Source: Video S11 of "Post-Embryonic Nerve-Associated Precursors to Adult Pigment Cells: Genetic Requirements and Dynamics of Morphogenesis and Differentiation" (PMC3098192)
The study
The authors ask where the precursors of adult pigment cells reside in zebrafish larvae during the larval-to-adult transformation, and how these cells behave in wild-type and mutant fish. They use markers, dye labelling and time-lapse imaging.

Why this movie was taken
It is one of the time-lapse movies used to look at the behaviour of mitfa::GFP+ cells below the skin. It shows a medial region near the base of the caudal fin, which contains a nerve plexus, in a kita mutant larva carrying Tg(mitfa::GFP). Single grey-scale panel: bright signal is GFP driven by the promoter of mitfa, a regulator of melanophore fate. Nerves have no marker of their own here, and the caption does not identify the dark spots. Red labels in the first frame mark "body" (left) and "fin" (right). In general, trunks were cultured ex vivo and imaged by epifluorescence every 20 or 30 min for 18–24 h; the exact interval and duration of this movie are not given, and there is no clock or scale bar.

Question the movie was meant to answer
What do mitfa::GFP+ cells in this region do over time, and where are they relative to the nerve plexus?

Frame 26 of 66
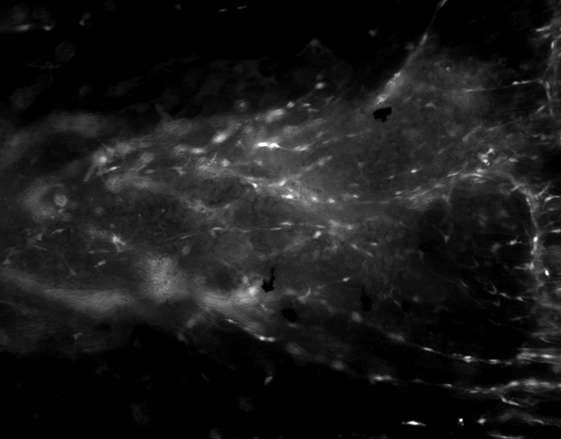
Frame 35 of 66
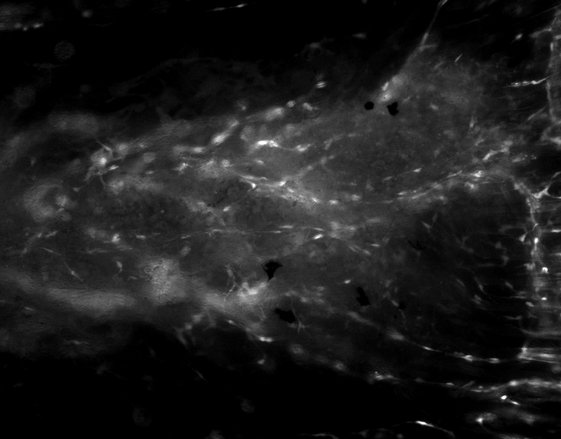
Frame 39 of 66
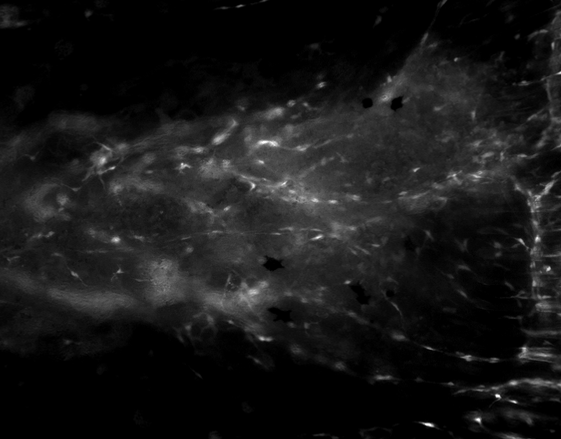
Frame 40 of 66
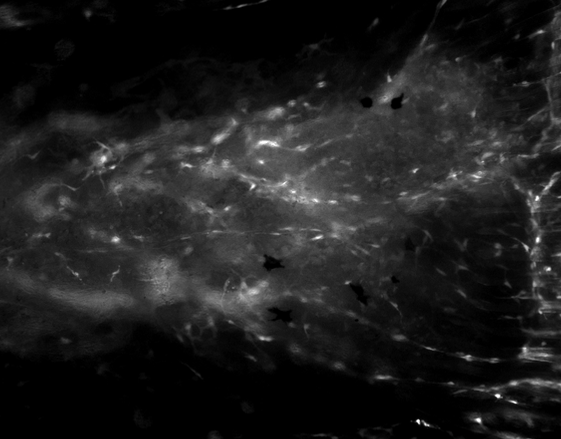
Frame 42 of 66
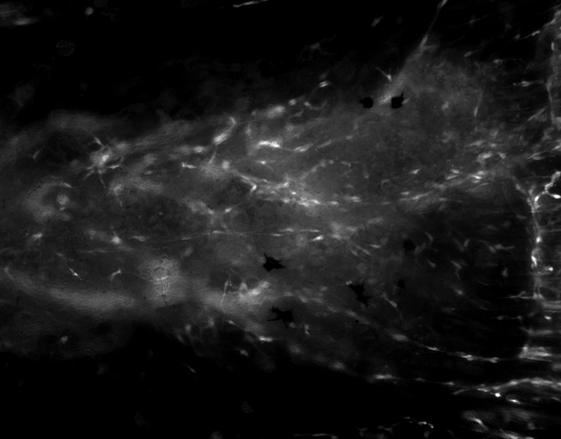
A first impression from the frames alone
An already melanised cell splits into two dark bodies that round up, separate and become nearly equal in size. Seen: one dark cell spreads, opens pale gaps, becomes two bodies around frames 28–32, and the two stay apart to the end. The smaller one later grows until the areas nearly match. Inference: a pigmented cell divides in a kita mutant, so pigment does not imply exit from the cell cycle and lack of Kita does not prevent division. Fragmentation, or two overlapping cells moving apart, is less likely but possible.

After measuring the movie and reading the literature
A pigmented zebrafish cell splits in two
In a kita mutant zebrafish tail, one black pigment cell of about five in view splits into two lasting black bodies, most likely by dividing, a behaviour the source paper already reports and counts in this mutant.

Melanophores, the black pigment cells of fish, are often thought to stop dividing once filled with melanin. The first reader saw one that seems to divide in a kita mutant. The split is real, and is one event among about five dark bodies followed in this movie. Until frame 27 there is one compact body at the dorsal edge of the fin base. It spreads in frame 28, holds two pale spots in frame 29, and is two bodies in frame 30. These contract, move from about 17 to 36 pixels apart and last to the end; the image is stable to half a pixel. The claim of equal size needs narrowing: areas match in frames 43-48 and 57-58, but differ between and after, and the body that began smaller ends nearly twice as large.

The test that would settle it, a nuclear and membrane label, cannot be run here. Division is therefore inferred, at about 85%. The main support is likeness to divisions the authors labelled in kita mutants. Fig 7G shows a spread cell with two pale spots and then two rounded bodies. In Video S16, two of the three arrowed events, segmented in a similar way, split into two bodies, one at 61:39 by area against 62:38 here.

Several measurements weaken this. The pale spots are no brighter than background and could be gaps between arms. In S16 the hole test was clear in only one of three arrowed cells, and that cell had one hole, not two. In frames 7-11 the dark object has a dense and a faint part that merge by frame 12, so two packed cells coming apart stays possible at about 12%. Death by fragmentation is unlikely, since both bodies persist for 36 frames and change shape. Video S4 shows no split in the frames viewed, a weak negative with few melanophores.

The biology is already in the source paper. Differentiated melanophores rarely divide in wild type (0.1% of 3822) but often in kita mutants (14% of 35), called a 70-fold rise, with Fig 7G and Video S16 from the same genotype and, for S16, the same region. That pigment does not imply leaving the cell cycle, and that Kita is not needed for division, both follow from that result; one cell adds no support about cause. Searches found nothing closer. This cell is an unmarked further example, so interest is low, though the first reader read it well.

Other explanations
Two apposed or overlapping melanophores separating: about 12%. For: the dense and faint parts in frames 7-11 that merge by frame 12; a summed area of 197 px in frame 33 against 154-187 before is compatible with this too. Against: about 15 frames as a single compact body, then spreading, fission and rounding within about five frames, as in labelled divisions. Fragmentation or death: about 2%. For: unequal pieces at first. Against: both persist 36 frames, change shape, and the smaller enlarges. Pigment redistribution or focus artefact: about 1%. For: pigment does spread and contract throughout. Against: complete separation with clear tissue between and no drift.

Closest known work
PMC3098192 (source, opened) is the nearest: same phenomenon, genotype and tail region, with rate, figure and movie. Left as new: only that this S11 cell is not pointed out. PMC10139689 (opened, passages only): zebrafish melanocyte regeneration; passages read concern dividing unpigmented mitfa+ progenitors, not pigmented kita-mutant cells. PMC4853480 and PMC3667786 (opened by keyword, no matching passage): pigment cell competition and stripe patterning; nothing can be concluded from them.

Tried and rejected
Drift and repeated frames: rejected. Summed area to separate division from overlap: does not discriminate. Pale spots as GFP-bright nuclei: not supported, no brighter than background. Pale holes as a general mark of division: only 1 of 3 arrowed S16 cells gave a clear hole by the raw mask. Second division among the lower melanophores: one becomes lobed, none clearly separated; dark specks nearby are too small to judge. One segmentation call gave no output and was rerun with a simpler mask.

